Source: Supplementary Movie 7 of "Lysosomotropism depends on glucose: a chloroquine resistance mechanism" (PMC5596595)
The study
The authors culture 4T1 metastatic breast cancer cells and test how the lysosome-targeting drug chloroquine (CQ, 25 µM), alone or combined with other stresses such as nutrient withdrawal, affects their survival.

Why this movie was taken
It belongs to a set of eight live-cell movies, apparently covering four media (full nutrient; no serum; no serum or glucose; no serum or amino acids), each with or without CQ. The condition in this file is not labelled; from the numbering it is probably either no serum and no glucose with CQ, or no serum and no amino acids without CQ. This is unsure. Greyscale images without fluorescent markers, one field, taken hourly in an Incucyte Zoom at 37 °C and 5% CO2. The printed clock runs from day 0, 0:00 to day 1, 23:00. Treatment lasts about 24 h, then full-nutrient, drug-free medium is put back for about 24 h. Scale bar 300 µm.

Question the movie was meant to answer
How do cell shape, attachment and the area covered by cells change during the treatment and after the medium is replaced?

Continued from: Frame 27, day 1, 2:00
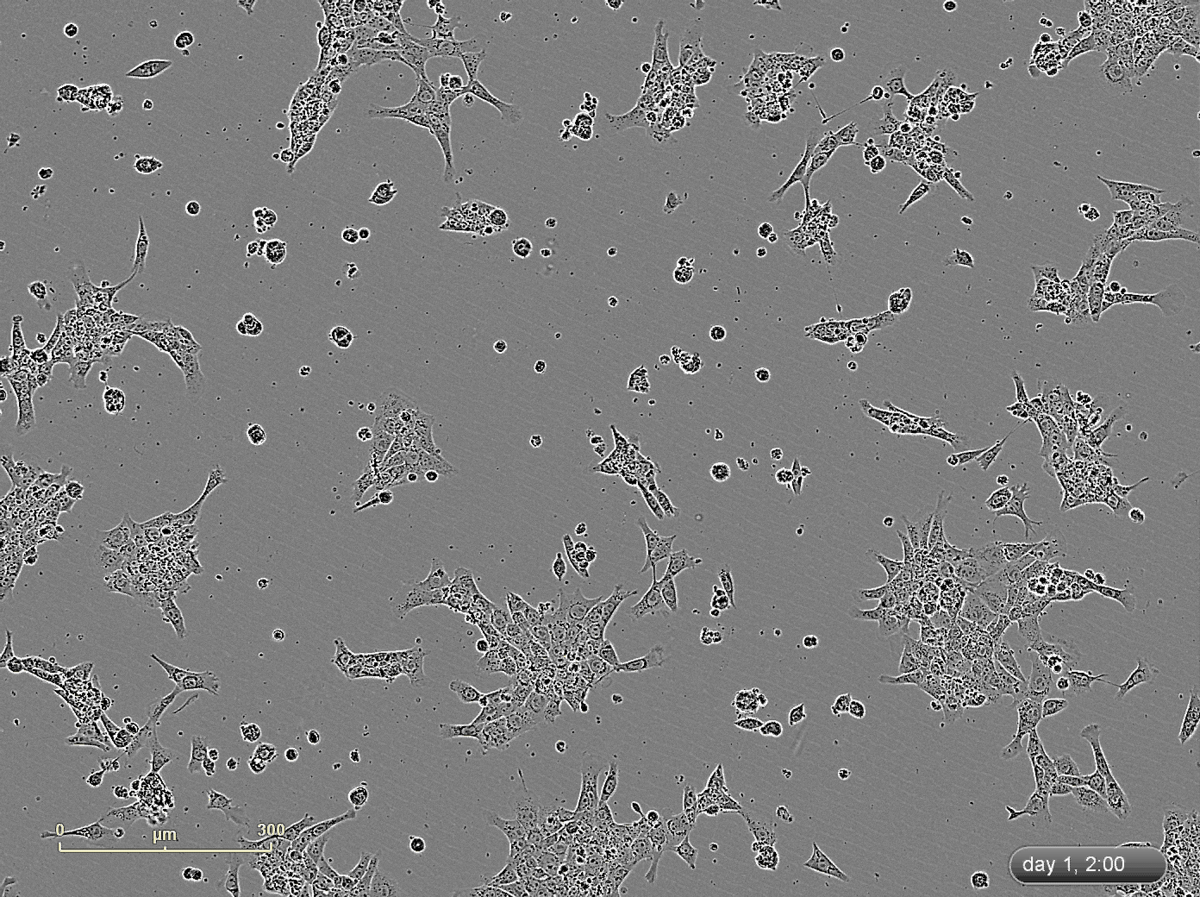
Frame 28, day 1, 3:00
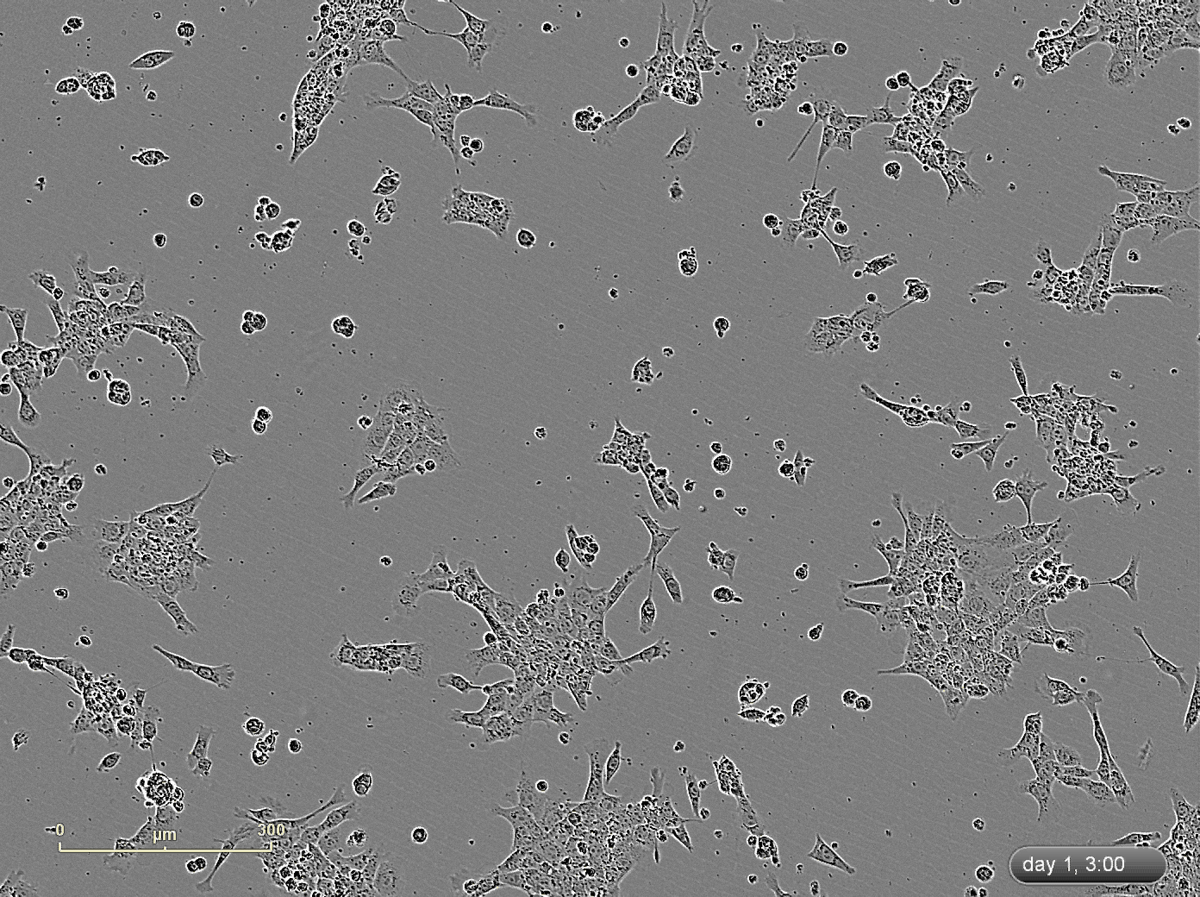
Recovery now reaches groups that had stayed compact, while strong traction keeps pulling thin junctional links apart. A granular strip right of centre opens within the hour into a flat patch of distinguishable cells, and the small island below the upper-left colony also flattens. Some dense patches I suggested might be beyond quick rescue can therefore respread. Beside the left-of-centre island, a rounded cell with a tail flattens into a spindle with a visible nucleus, consistent with new adhesions and actin-driven spreading.

The same motility stretches colonies. The left-hand colony's upper arm thins to a thread ending in a small star-shaped cell, and the chain below loses its bridge, leaving a two-cell spindle. Below the largest right-hand colony, the lower chain separates too. These moving cells look alive, so dispersal fits better than death.

The lower-left strip remains knobbly and a small bottom group compacts, so recovery is still uneven. One round single becomes a touching pair, possibly division, but hourly sampling cannot confirm it.

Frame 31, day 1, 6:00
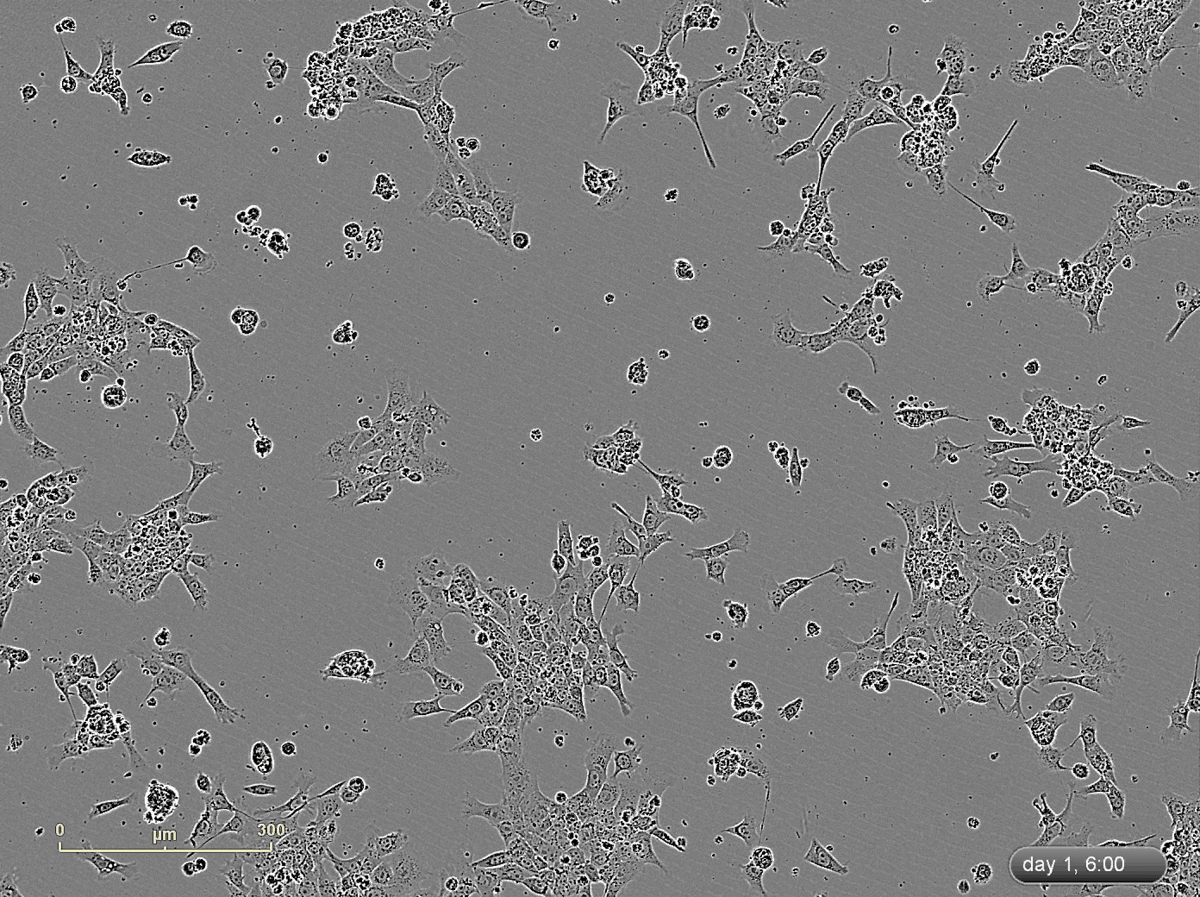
Recovery differs between neighbours within the same cluster: motile cells crawl out of compact groups, leaving dense, phase-bright remnants whose viability these images do not report. Left of the lower central island, a granular strip sends flat cells from one end by 4:00. They reach the island by 5:00, and by 6:00 the link is broken, leaving a phase-bright mass with little spread margin. The lower-left strip also opens, with spread cells around a bright core that may be dying cells and debris. Its knobbly look therefore hid viable cells.

Junctions are being rebuilt too. The small island below the upper-left colony joins the colony's star-shaped lobe by 4:00 and stays attached, while flat cells bridge the lower central and bottom colonies by about 5:00. Restored nutrients and growth factors could support this through actin and adhesion turnover. Migration explains the bridging without requiring division.

Contraction persists locally. The upper-left colony's downward arm shortens into a granular lobe by 6:00, and a strip beside the bottom colony balls up. Many round singles still do not spread.

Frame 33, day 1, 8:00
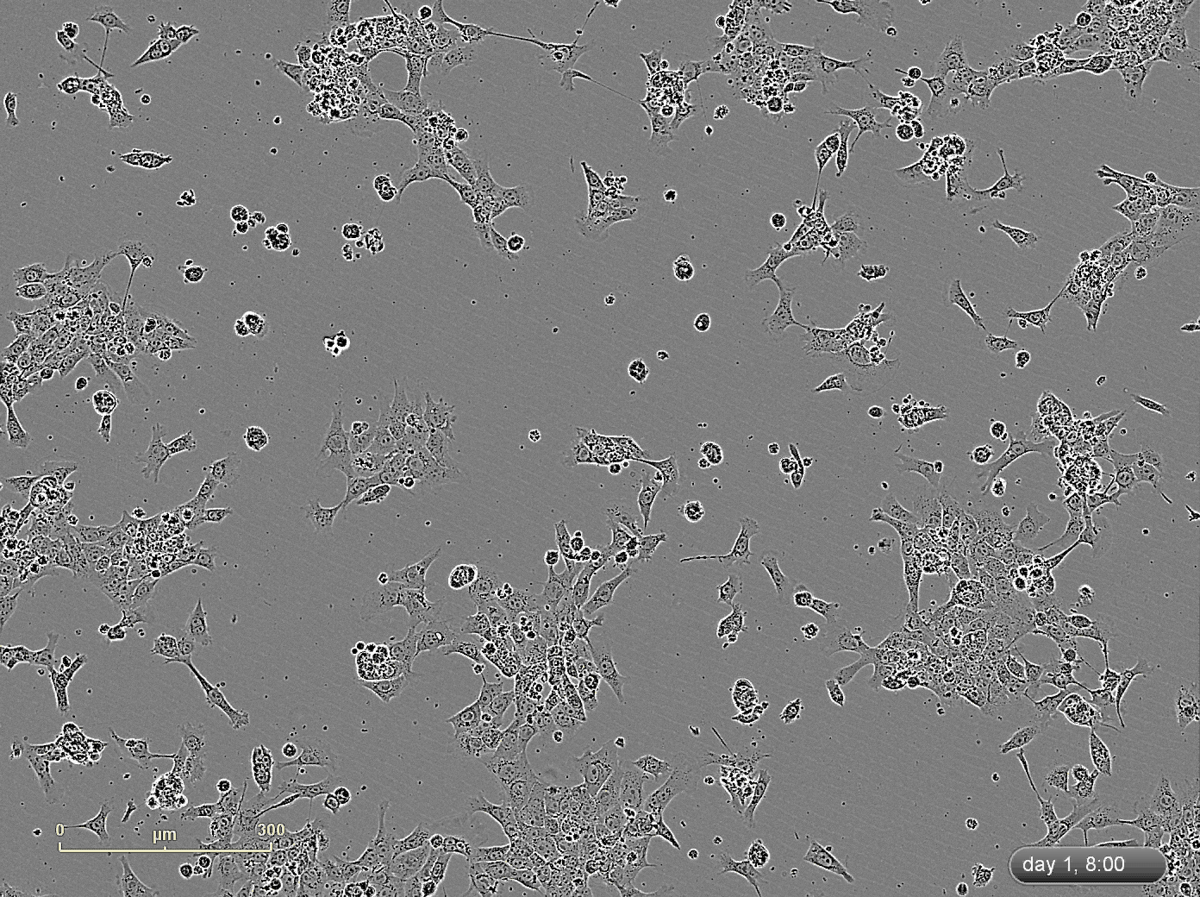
Recovery is now strong enough to rebuild connections between islands. Right of centre, the upper group sends flat cells downward while the left end of the crescent below extends toward it, and by 8:00 they form one chain. Cells also bridge the granular mound to the largest right-hand colony, and the upper-right colony regains contact with its neighbour. Junctions probably form where motile cells meet, which requires no division.

Compact groups keep respreading. One below the upper-central islands becomes triangular by 7:00 and flattens further, and a mass near the bottom opens into a spiky cluster. The phase-bright mass left of the lower central island, which I called a remnant, now has flat cells around it and touches the island again; these may be its own survivors or arriving neighbours.

Traction still breaks links: the left-hand colony loses its lower chain, and an upper-central island loses its tail and compacts. Many round singles remain unspread.

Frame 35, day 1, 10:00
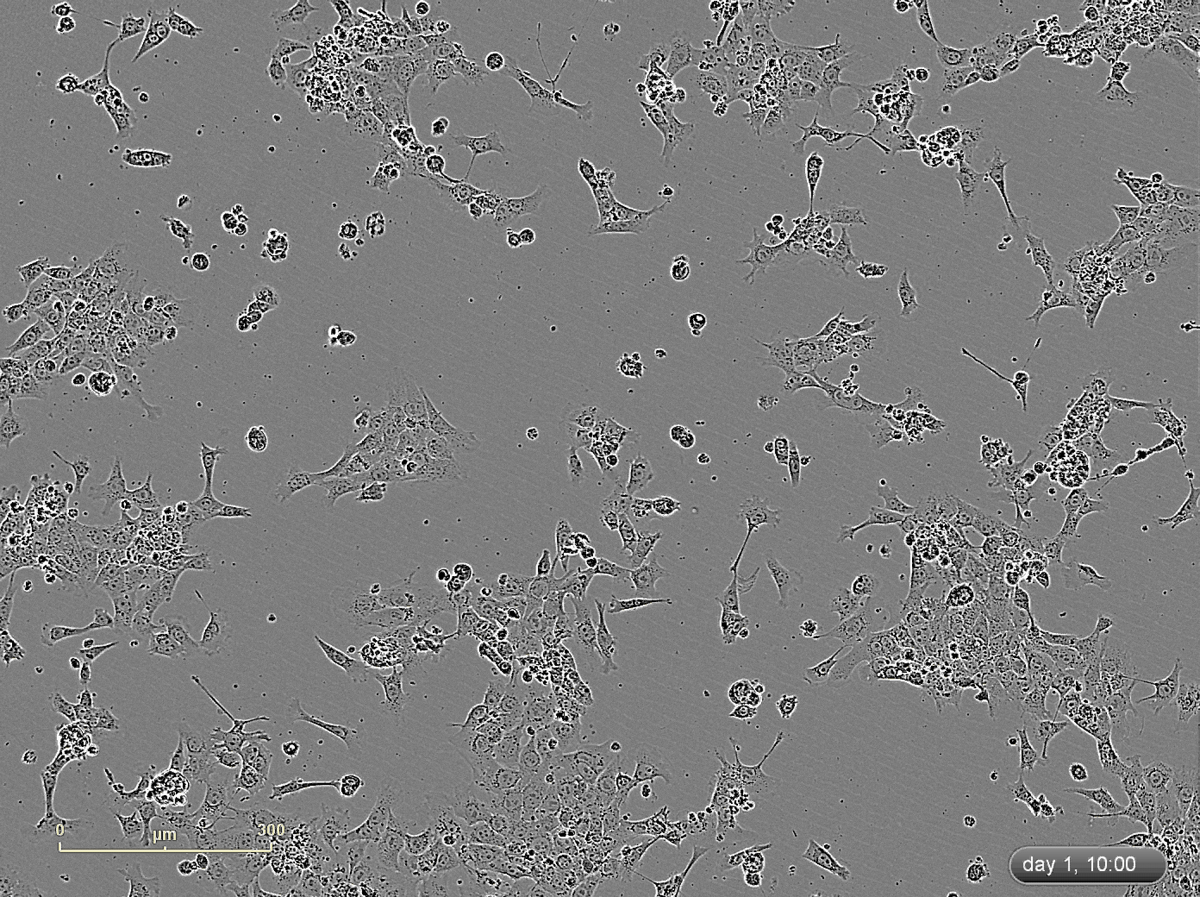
Survivors are now consolidating into sheets as well as reaching toward each other, consistent with sustained actin protrusion and stronger junctions; cell cover rises from about 39% to 42% of the field, above the highest value reached during treatment. The largest right-hand colony largely closes a gap along its left side and fills in at lower right with flat cells, while flat cells also fill the hollow in the upper-left colony. Spreading and migration can account for the local filling within two hours; any contribution from division is unresolved.

The phase-bright mass left of the lower central island loses its compact outline among fanned-out cells and now joins the island, so "remnant" was too strong. The granular strip above that island also opens into a spread cluster.

Connections remain temporary: the upper group and crescent I reported joining separate by 9:00, and the crescent then links to a knobbly cluster below. The granular mound keeps a dense round core and a thin, beaded side strand, suggesting local retraction or damage. Isolated round singles are fewer, but some remain unspread.

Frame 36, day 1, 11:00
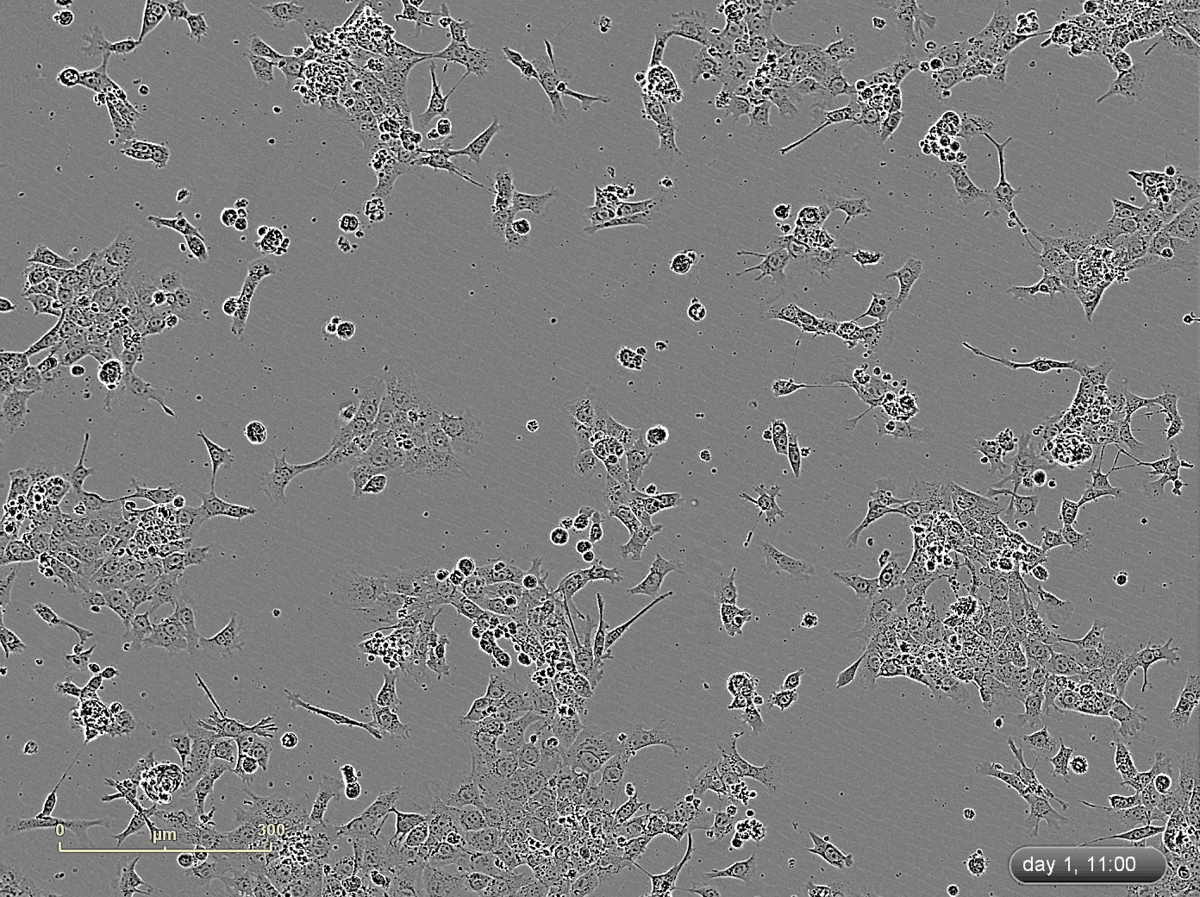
Survivors keep spreading, but their traction is also pulling new connections apart, so recovery still looks more like active remodelling than steady sheet growth. The crescent detaches from the knobbly cluster below, so that link was brief. The cluster now holds a small tailed cell by a thin strand, and the crescent contacts a spread cell above it. The upper-left colony's lower lobe also parts, leaving a separate group. Nearby, a long two-part bridge breaks and its upper cell keeps a beaded tail, as expected when a rear adhesion releases late.

Adhesion grows elsewhere. A rounded cell with thin processes flattens into a long spindle touching the granular mound, and spiky cells now replace that mound's beaded strand, so the strand did not signal lasting damage. A stack of round cells at left also elongates, probably a respreading group.

The largest right-hand colony gains flat cells along its left edge, yet a gap opens inside it. A smooth round body beside the gap turns granular and irregular, possibly a dying cell.

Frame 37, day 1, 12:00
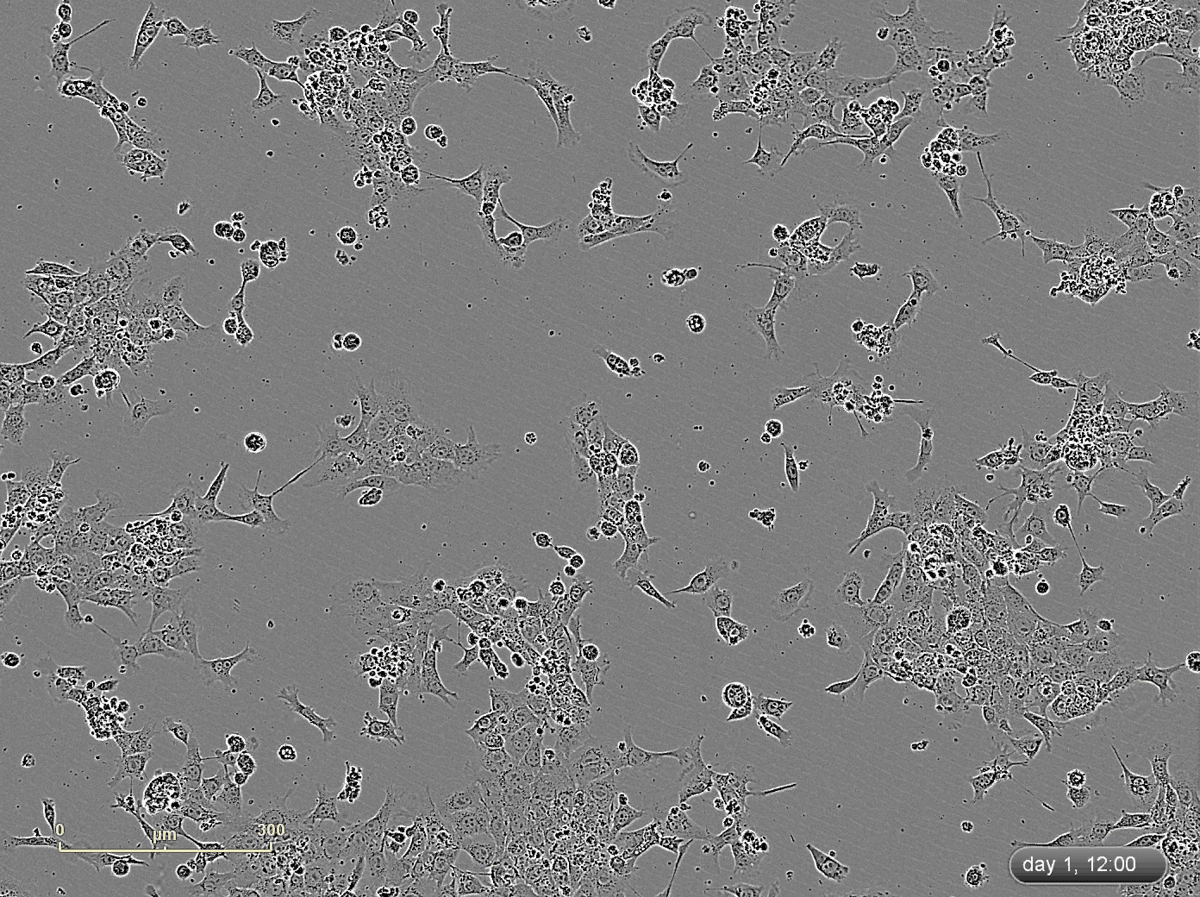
Survivors are using traction to build some links and tear others, while local gap closure shows that the sheet still coheres. The gap inside the largest right-hand colony shrinks to a slit as flat cells with visible nuclei fill in around the granular body. That body persists at its edge, so its fate remains open. Flat cells also spread around the neighbouring granular mound, whose round core shrinks.

Contact extends between colonies: the outlying cell of the left-of-centre island now joins the left-hand colony, bridging them by a thin thread, and the bottom colony reaches the spiky cluster beside it.

The crescent comes apart. Its left side is replaced by flat cells hanging from the upper group, and its right end by a knobbly clump, perhaps damaged cells that migrating neighbours left behind. A star-shaped cell left of the right-hand colony also appears to have collapsed into a few bright bodies, so late retraction or death is still possible after refeeding.

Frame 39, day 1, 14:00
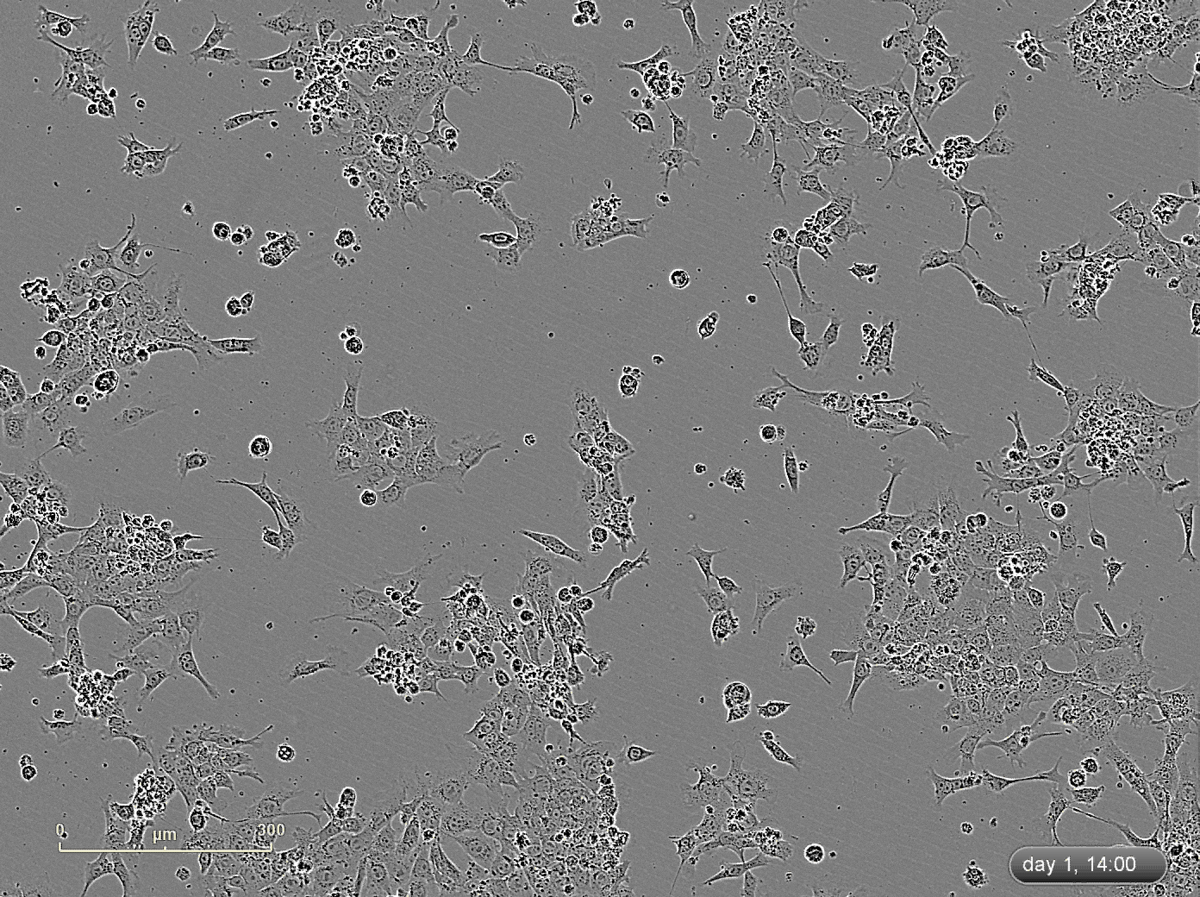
Survivors keep regaining adhesion, now even in groups that looked damaged, while traction goes on trading old links for new ones. The knobbly clump left by the crescent gains flat cells along one side, so "damaged and left behind" was too strong. The cluster below it compacts by 13:00, then stretches into spiky arms at both ends. The granular body in the largest right-hand colony loses its bright rim and flattens into the sheet by 13:00–14:00, which weakens my suggestion that it was dying, although its coarse texture persists.

Two cells above the granular mound, separate from it at 13:00, form a chain touching it by a fine thread at 14:00. Meanwhile the thread to the left-of-centre island is gone by 13:00, and its former anchor cells leave the left-hand colony by 14:00. The bottom colony also loses its spiky neighbour. Migration with adhesion turnover explains this exchange; division remains unresolved. Dense bright cores persist, but isolated round singles are now less than half as many as soon after refeeding, because they have spread, merged with growing islands or detached.

